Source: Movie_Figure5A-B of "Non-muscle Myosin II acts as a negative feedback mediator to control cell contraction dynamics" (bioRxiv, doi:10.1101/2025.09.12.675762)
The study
The authors use simulations, drugs, and long-term or rapid light-controlled perturbations to ask how feedback shapes the Rho signal network that controls contraction in adherent human U2OS cells. ROCK1 is a kinase that acts downstream of Rho and activates non-muscle Myosin II.

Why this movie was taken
It shows the rapid perturbation in one cell treated with nocodazole (30 µM) to stimulate the Rho network. A 405 nm pulse in TIRF mode uncages a chemical dimerizer across the whole attachment area, intended to bring ROCK1 to a membrane receptor (not shown). Left panel: mTurquoise2-ROCK1-eDHFR, the perturbation. Right panel: mCherry Rhotekin-based Rho activity sensor, same cell; brighter means more sensor near the membrane. Greyscale TIRF, about 8 s per frame; printed clock 00:00 to 39:52 min:sec. Scale bar 10 µm. The legend puts uncaging at timepoint 0, but this may not match the printed clock, so the pulse may come later in the movie.

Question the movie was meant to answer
Does the Rho sensor signal, in level or in pattern over space and time, differ before and after the light pulse, and if so how?

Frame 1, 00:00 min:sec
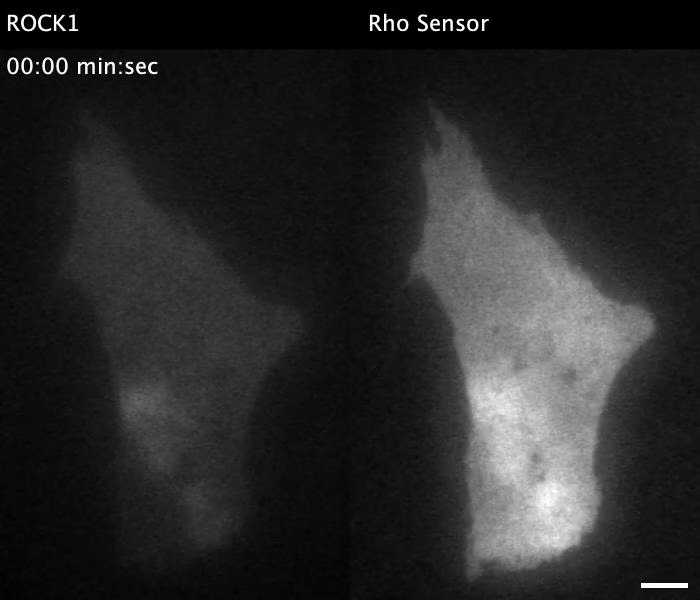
This U2OS cell is caught with its Rho network switched on unevenly, with active Rho concentrated in patches in one half of the attachment area. In other work, nocodazole dissolves microtubules and frees the Rho activator GEF-H1. Active Rho can recruit more GEF-H1, amplifying itself, and it also turns on ROCK, which drives Myosin II phosphorylation and contraction. Slower inhibition tied to actomyosin then shuts Rho off, so activity can come and go as pulses or waves. The experiment will force ROCK1 to the membrane and ask whether this downstream arm feeds back on Rho itself.

The Rhotekin-based sensor, which binds Rho-GTP, is strongest in two broad patches in the wide end of the cell and lower and more even toward the tapered end. ROCK1 is faint over most of the basal surface, as expected if it is still largely cytosolic and not yet tethered by the dimerizer. Its weak enrichments lie in roughly the same places as the sensor patches, probably because Rho-GTP binds ROCK1 there, though closer membrane contact or more cytoplasm in the TIRF field could brighten both. One frame cannot show whether these patches pulse or travel; the following frames, before ROCK1 rises, will set that baseline.

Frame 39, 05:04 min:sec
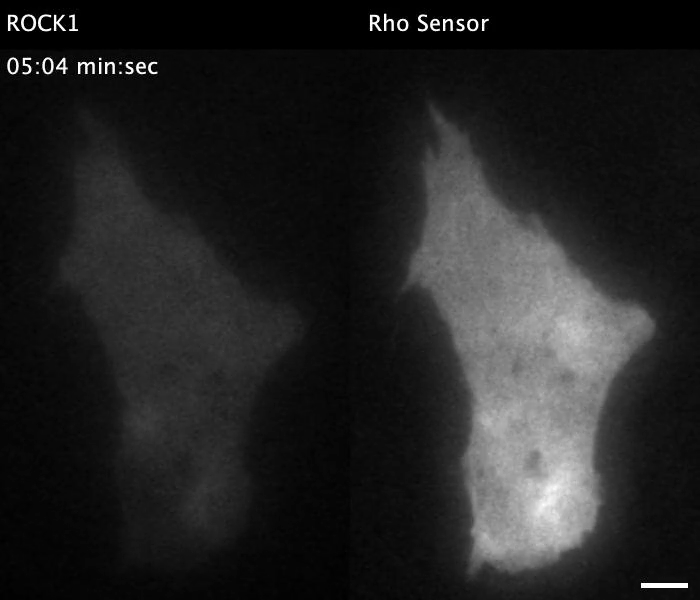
The Rho network is switching itself on and off locally, with no ROCK1 rise to suggest the light pulse has come, so this is the cell's baseline. The flank patch in the wide half is still strong at 00:48. By 01:44 its activity has shifted inward and toward the wide end, joining the second patch, and the flank then dims over the next minutes. That second patch stays active throughout, while a new, weaker patch emerges by the side protrusion from about 02:30. Rho activation therefore moves over minutes within a nearly unchanged outline, fitting local self-amplification followed by delayed inhibition, though no full cycle is yet visible.

ROCK1 enrichment at the flank shifts and fades along with the sensor, which supports recruitment by Rho-GTP, although membrane proximity could still contribute. The protrusion patch has no clear ROCK1 counterpart, perhaps because its Rho activity is too weak. ROCK1 also dims slightly overall, possibly through bleaching.

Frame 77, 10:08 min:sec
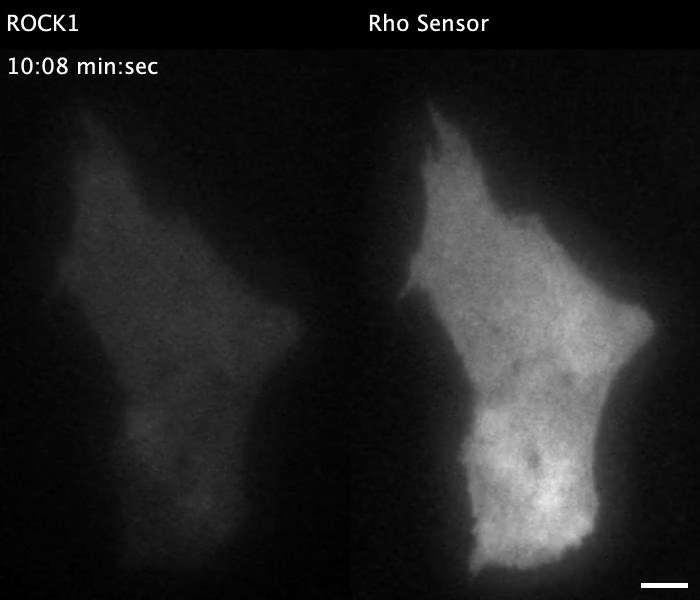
The Rho network now completes a full local cycle and spreads its activity across the cell, still without the general ROCK1 rise expected from uncaging. The patch by the protrusion has switched off by 05:52. Rho activity then flares mid-cell at 06:48, spreads through much of the wide half, and reaches the protrusion base by about 07:12–07:36. It peaks there around 08:00–08:24, roughly 15 µm from the mid-cell flare, while the mid-cell region behind it quiets. By 10:08 the protrusion base is nearly back to its level before the wave. This fits a wave of self-amplifying Rho activation followed by slower inhibition, probably tied to actomyosin. The wide-end patch varies but never fully shuts off, so inhibition may be weaker there.

ROCK1 gathers in a flank-to-mid-cell band at 06:48, extends to the protrusion base by 07:36 together with the sensor, and fades with it. Its appearance there once Rho is strong supports the earlier guess that the first protrusion patch was too weak to recruit visible ROCK1.

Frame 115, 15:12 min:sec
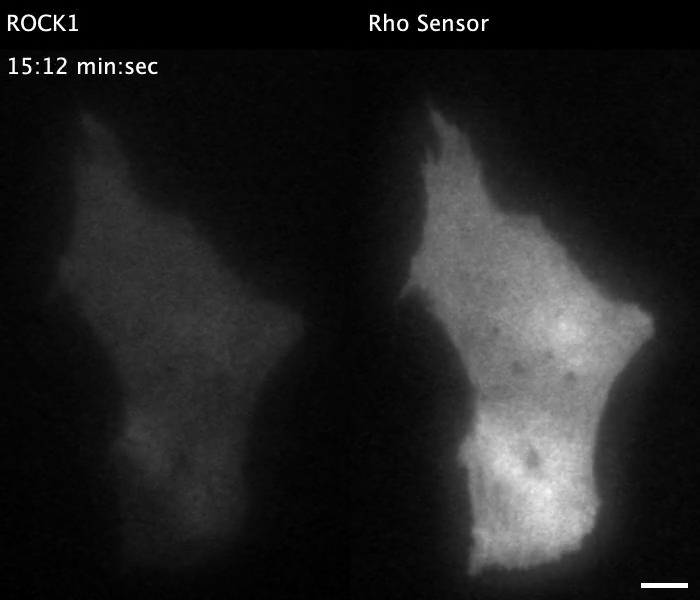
The cell is still in its spontaneous baseline, and Rho is firing again without a ROCK1 surge that would mark uncaging. Around 11:52 the wide-half activity pushes inward toward mid-cell, but it draws back by 12:40 without visibly reaching the protrusion. Inhibition left over from the previous wave may have stopped it, though a weaker start could too. The protrusion base, lowest around 11:00–12:50, reactivates from about 13:36 and is a compact, bright focus by 15:12, roughly 7 min after its last peak. Quieter membrane separates it from the wide half, so this looks like local ignition, probably once inhibition had decayed, more than arrival of a wave. The wide half stays active while its strongest zone keeps reshaping, now as an oblique band from the flank.

ROCK1 follows modestly, near the inward push at 11:52, at the flank later, and as a faint rise at the protrusion base that grows with the new focus. Even a weak Rho pulse therefore seems to bring some kinase to the membrane, as reported for ROCK1 in other Rho activity zones (PMC13646499).

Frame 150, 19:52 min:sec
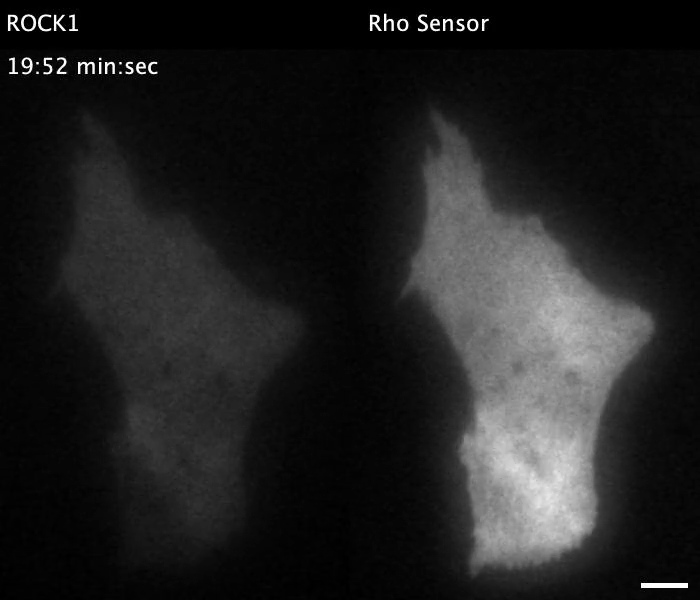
The Rho network keeps cycling on its own, and ROCK1 still shows no general rise at the membrane, so nearly 20 min of spontaneous baseline is now on record. The focus at the protrusion base spreads and weakens by 16:48 and is nearly gone at 17:36. It reignites in almost the same place at 18:16, then broadens and fades again. That is about 3 min between peaks, against roughly 7 min before, so inhibition probably decays at varying speeds or ignition is partly random.

The wide half follows its own timing: Rho activity concentrates near the wide end at 16:00–16:48, drops by 17:36–18:16 and recovers by 19:04. Small focus shifts may exaggerate these swings, but cannot explain the protrusion brightening while the wide half is low. Quieter membrane between them suggests separate local pulses, not a wave crossing the cell.

ROCK1 is weakly enriched at the flank around 16:00–16:48, fades by 18:16 and faintly returns at 19:04. At the protrusion base it dips and then rises slightly with the 18:16 pulse while the flank is low, so each site appears to recruit ROCK1 through its own Rho-GTP.

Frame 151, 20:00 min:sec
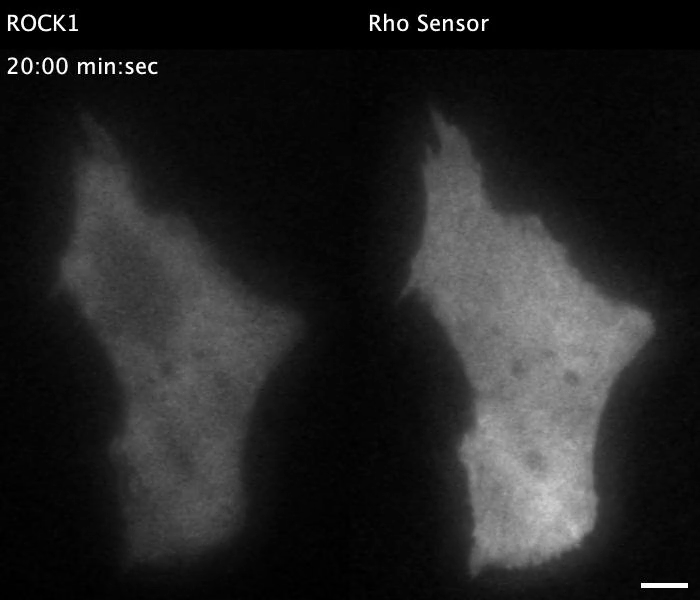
The light pulse has now acted: within one 8 s interval, ROCK1 rises across nearly the whole attachment area, as expected if the uncaged dimerizer tethers cytosolic kinase to its membrane receptor. Recruitment no longer follows Rho-GTP, because the tapered end and side protrusion gain ROCK1 and the earlier flank enrichment largely merges into the general rise. An oval zone in the tapered half lags behind, probably because the nucleus lies above it, leaving only a thin cytosolic layer to supply ROCK1.

The Rho sensor does not jump up with ROCK1. It falls by about 13% over the most active quarter of the membrane, at the wide end, flank and protrusion base together, so its patches contrast less. The quiet tapered half changes by only about 1%, and the cell edge stays as sharp, so bleaching or defocus is a poor explanation. No 8 s fall in the spontaneous baseline exceeded about 4%, so a pulse simply fading is unlikely too. Fast inhibition through ROCK1, or ROCK1 displacing the sensor from Rho-GTP, remain possible. The outline is unchanged, so no contraction is visible yet.

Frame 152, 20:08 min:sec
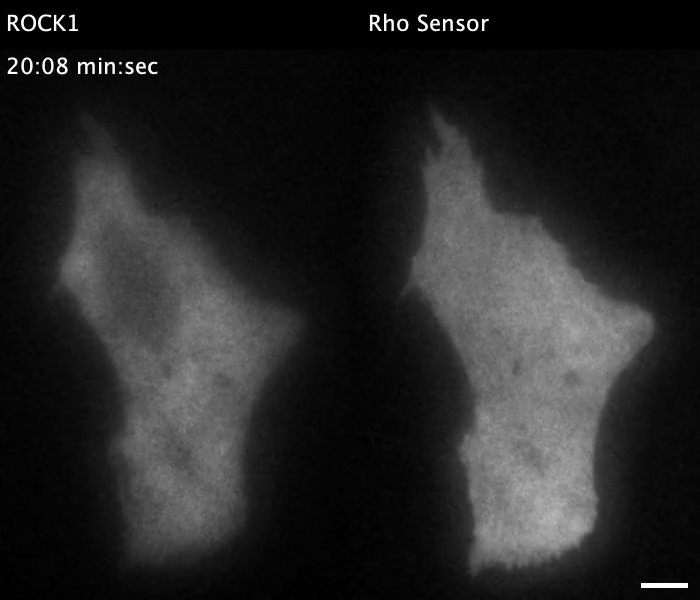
ROCK1 is still accumulating at the membrane, so the uncaged dimerizer keeps capturing kinase from the cytosol and tethering has not yet saturated. ROCK1 brightens further through the wide half, mid-cell and around the oval zone, which now stands out more because it fills more slowly. This supports the guess that the nucleus there limits the local supply of cytosolic kinase.

Meanwhile the Rho sensor signal falls again at every active site at once. Over 16 s the active quarter of the membrane has lost almost 20%, while the quiet tapered half has barely changed; the flank and central activity flatten towards the rest of the cell and only the wide end stays modestly higher. Spontaneous activity never fell by more than about 5% in 16 s, so the pulse, not a passing Rho cycle, probably caused this. Rho-GTP has decreased or become less available to the sensor. Myosin II may be too slow to be the whole cause: in a companion movie of this study, Myosin IIa gathers only about a minute after ROCK1 is tethered. ROCK1 competing with the sensor for Rho-GTP, or a faster arm of inhibition, could act first. The outline has not retracted.

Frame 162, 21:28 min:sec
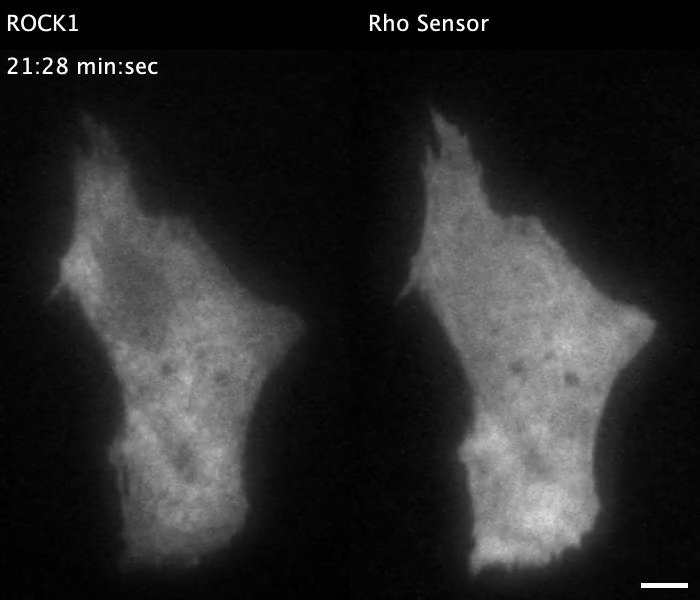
The Rho network is still active about a minute and a half after ROCK1 was tethered, so the extra kinase has not simply shut it off. The sensor is lowest around 20:16–20:24, when active membrane has lost about a fifth of its signal, and creeps back from about 20:40. Mid-cell recovers first, regaining its pre-pulse level by 21:20, while the wide end is still roughly 20% below it. Patches stand out at the wide end, flank and protrusion base at 21:28, though sharper focus exaggerates that last step. The steady rise before it is real reactivation, perhaps because Rho's self-amplification is overcoming inhibition. Focus was no softer during the dip than before the pulse, so defocus does not explain the flattening.

ROCK1 gains little after about 20:24, so tethering is probably near saturation. Its zone beneath the presumed nucleus becomes less distinct, as if tethered kinase is spreading in along the membrane. ROCK1 remains broad and weak at the Rho-rich wide margin, fitting receptor tethering over Rho-GTP binding. The outline shows no clear contraction.

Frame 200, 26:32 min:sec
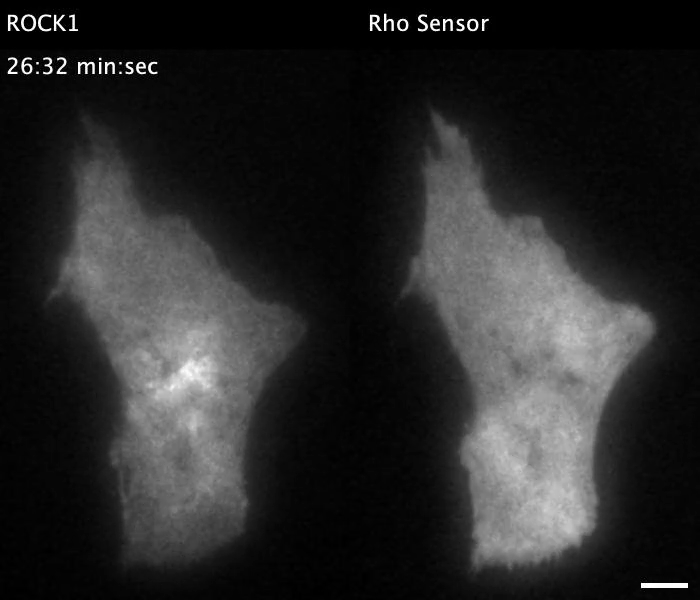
The Rho network fires another pulse at mid-cell, and tethered ROCK1 then gathers inside it, about 2–3 min after uncaging. Rho climbs steadily from 22:00 into a band from mid-cell to the protrusion base. From about 23:00 the band goes dark along its middle and splits in two. The stronger arm peaks around 24:00–24:30 and moves about 5 µm into the wide half by 26:24 while fading; the other arm dims near the protrusion base. Pulsing therefore survives the perturbation, and since mid-cell also flared at 06:48, ROCK1 need not have started this pulse.

ROCK1 begins concentrating at mid-cell by 22:48 and becomes a bright star-like focus by 24:00–25:12. It lies exactly in the dark middle strip, where Rho falls by over a fifth as ROCK1 rises by about a third. Membrane lifting away would dim both, and Rho-GTP binding would keep them together, so local inhibition of Rho is more likely, probably through Myosin II pulling cortex and kinase together. In a companion movie of this study, Myosin IIa roughly doubles within about 3 min of tethering and becomes co-enriched with ROCK1. By 26:32 the focus has broadened into short branches and outlasts the Rho flare. ROCK1 dims at the wide end. The outline barely changes, so any contraction is internal.

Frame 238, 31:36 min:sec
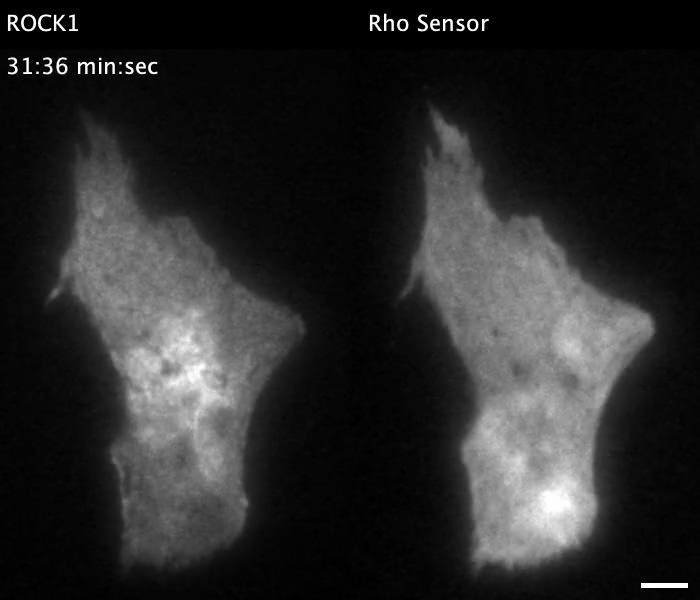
The Rho network is settling into separate, fairly stationary foci at the cell's sides, while tethered ROCK1 occupies a growing mid-cell network between them. Sensor signal brightens at the protrusion base by 28:16–29:04 and narrows there to a small focus. A flank patch stands out at 29:52 and then softens, while a wide-end focus builds from about 29:52 and is the brightest in the cell by 30:48–31:36. No wave links these sites, so each probably self-amplifies locally.

ROCK1 is now largely complementary to Rho: its cluster spreads into branches toward the wide half, while the corner with the strongest Rho becomes ROCK1-poor. Local inhibition by ROCK1–Myosin II could confine Rho to these margins, or contractile flow could carry tethered kinase inward, away from Rho-rich cortex. Wide-end foci existed before the pulse, so causality is unproven. The outline still barely moves.

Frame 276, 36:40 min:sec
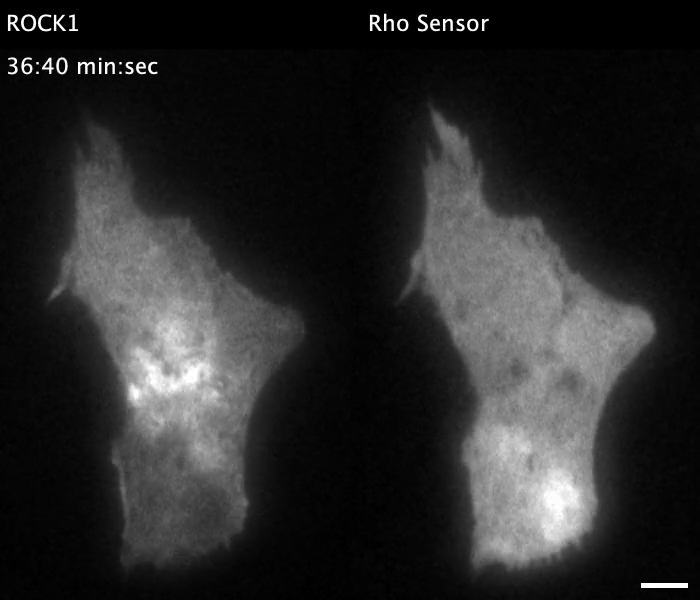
The Rho network is now holding activity in place more than cycling it: the wide-end focus stays the brightest site for the whole five minutes, swelling around 33:20 and 34:56 without switching off. The flank patch also persists but keeps reshaping, and the protrusion-base focus fades into a diffuse signal by about 34:08 and does not clearly reignite. Self-amplification probably outweighs inhibition near the wide end, although Rho never shut off fully there before the pulse either.

Tethered ROCK1 is reorganizing from the branched network into a denser transverse band at mid-cell, with a bright clump already at the flank-side edge by about 33:00 and brightening steadily afterwards. Rho stays low around it, and the Rho-rich corner remains ROCK1-poor. Myosin-driven compaction of cortex, with local Rho inhibition, would fit, but myosin is not imaged. The two small dark spots at mid-cell appear near matching gaps in ROCK1, so they probably reflect poor membrane contact more than Rho inhibition. The outline still holds, so any contraction stays internal, perhaps resisted by adhesions.

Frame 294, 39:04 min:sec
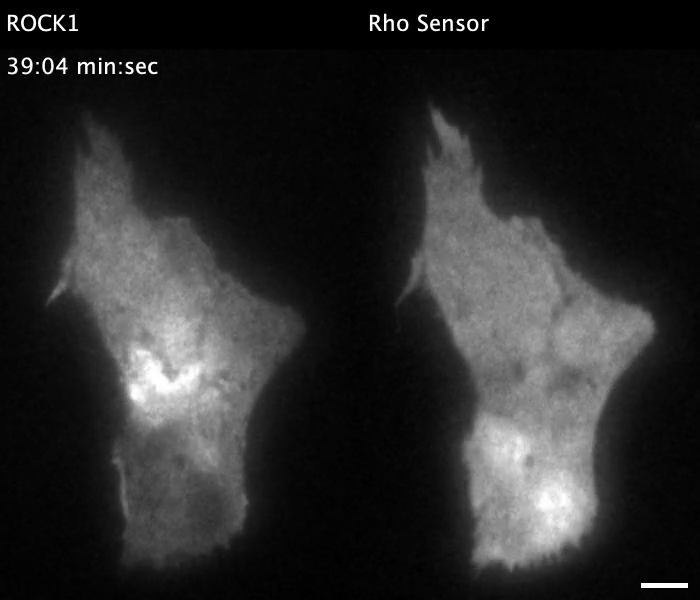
The Rho network now holds two settled sites of activity in the wide half, with little cycling elsewhere. The wide-end focus varies in size and brightness but never switches off. The flank patch strengthens around 37:36 and again by 38:48–39:04, with a sharp border toward mid-cell, though it remains about a fifth dimmer than the wide-end focus. The protrusion base stays diffuse, with no new pulse.

Tethered ROCK1 packs further into a compact V-shaped mass on the flank side of mid-cell, while its branch toward the wide end fades. Its edge abuts the Rho flank patch with little overlap, strengthening the complementary pattern. Actomyosin flow probably gathers ROCK1-bearing cortex and local inhibition keeps Rho out, leaving Rho to self-amplify where ROCK1 is sparse.

Across the movie, forced ROCK1 recruitment gave no immediate Rho surge; a dip and one more mid-cell flare, which split around the gathering ROCK1, preceded this shift from roaming pulses to stationary foci. With one cell and ongoing nocodazole, slow drift could contribute.

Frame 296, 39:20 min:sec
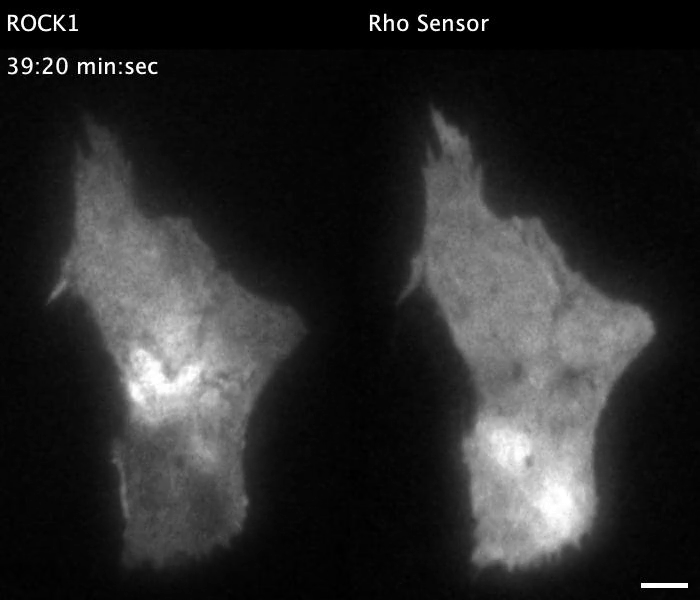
The Rho network keeps self-amplifying at its two established sites without spreading out of them. Over these 16 s both brighten: the wide-end focus grows broader, and the flank patch gains at least as much in proportion, its local peak rising by about 12%. Sharper focus at 39:12 exaggerates the rise in both, but at 39:20, with focus again much as at 39:04, both remain stronger. A small real gain in Rho-GTP is therefore likely. Mid-cell and the protrusion base stay quiet, so the foci are fluctuating in place rather than launching a wave.

Tethered ROCK1 keeps its V-shaped mass essentially unchanged, and the flank patch intensifies right up to that border without crossing it. This fits inhibition, probably through Myosin II, confining Rho activity to ROCK1-poor membrane, although a stable difference in the cortex could hold both patterns in place. The outline does not move, so this Rho rise has no visible contractile effect yet.

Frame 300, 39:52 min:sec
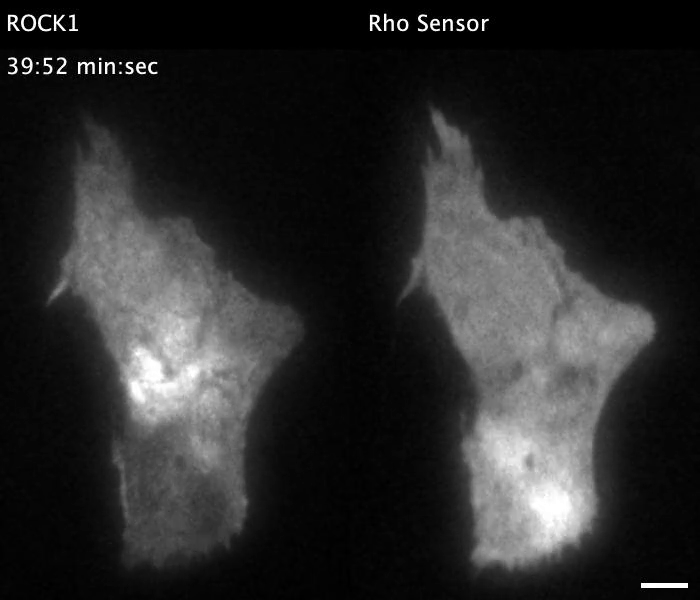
The Rho network keeps its two sites in the wide half, but they now move apart in strength: the flank patch dims and spreads, mostly by 39:44, returning close to its 39:04 level, while the wide-end focus keeps its size and stays bright. Focus or bleaching would affect both together, so Rho-GTP is probably falling at the flank alone. The flank's gain was thus a fluctuation lasting about half a minute, not a lasting change. Each site seems to set its own balance of self-amplification and inhibition.

Tethered ROCK1 does not advance into the flank as Rho dims; its V-shaped mass only rearranges internally. Local inhibition need not come from new ROCK1 arriving, and may reflect Myosin II activity not imaged here. The outline is still.

The movie ends with Rho in stationary, fluctuating foci, largely excluded from ROCK1-rich membrane, where waves and pulses roamed before uncaging. In one cell, this suggests but does not prove ROCK1 feedback.

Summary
Nocodazole, in other work, frees GEF-H1, so Rho can amplify itself while Myosin II-linked inhibition follows more slowly (PMC7710677). Before uncaging, this cell's Rho activity came and went in that way. A wave spread about 15 µm from mid-cell to the side-protrusion base (06:48–08:24), and weaker separate pulses fired there around 15:12 and 18:16. ROCK1 followed these patches weakly, probably by binding Rho-GTP at the membrane, as reported elsewhere (PMC13646499).

At 20:00 the dimerizer tethered ROCK1 across the attachment area, levelling off by about 20:24. The Rho signal flattened within 16 s, crept back from about 20:40, and flared at mid-cell from 22:00. Tethered ROCK1 then gathered in the middle of that flare, where Rho went dark, and the flare split in two. ROCK1 later branched and packed into a dense V-shaped mass, probably through actomyosin flow, while Rho settled at two sites in the wide half, the flank and wide end. The result was largely complementary ROCK1-rich and Rho-rich membrane.

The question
Yes, the Rho signal differs in both level and pattern. In level, active membrane loses about 20% within 16–24 s of the pulse, while quiet membrane loses under 5%. Focus is unchanged, and no spontaneous fall exceeded about 5% in 16 s, so defocus, bleaching or a fading pulse are poor explanations. ROCK1 competing with the sensor for Rho-GTP remains possible, so a true drop in Rho activity is likely but unproven. The dip is transient: cell-average signal is back by about 23:00, although the wide end recovers only near 28–30 min. No immediate Rho surge appears.

In pattern, the 22:00–26:24 flare loses Rho where ROCK1 concentrates, and later activity holds at stationary foci beside ROCK1-rich membrane (36:40, 39:52). This suggests local, delayed negative feedback. However, the largest waves had already ended by about 10 min, and one cell without a light-only or kinase-dead control cannot exclude spontaneous drift.

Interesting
1. Tethered ROCK1 began widely spread but clustered where Rho then fell. ROCK1 may drive flow that concentrates itself, a mechanical positive feedback. The clustering is certain, the mechanism a guess. In a companion movie of this study, Myosin IIa starts to gather about a minute after tethering and becomes co-enriched with ROCK1, which fits the mid-cell cluster but looks too slow for the first dip. Imaging Rho and myosin together, with blebbistatin and kinase-dead ROCK1, would separate the two.

2. The wide end was the most active Rho region for most of the movie, including before uncaging, whereas the protrusion base switched on and off. Local GEF-H1 supply or weaker inhibition could set this bias. I am fairly confident of the bias, less so of its cause. Imaging GEF-H1 and activating Rho locally at both sites would help.

3. Forced ROCK1 recruitment produced almost no retraction: the attachment area changed by about 1% or less after the pulse. The modest indentations at the tapered half and flank formed by 15:12, before it. Adhesions may have resisted added tension, or Myosin II was already near its limit. I am confident of the small response, unsure of the reason. Traction-force imaging and phospho-myosin staining could separate these.

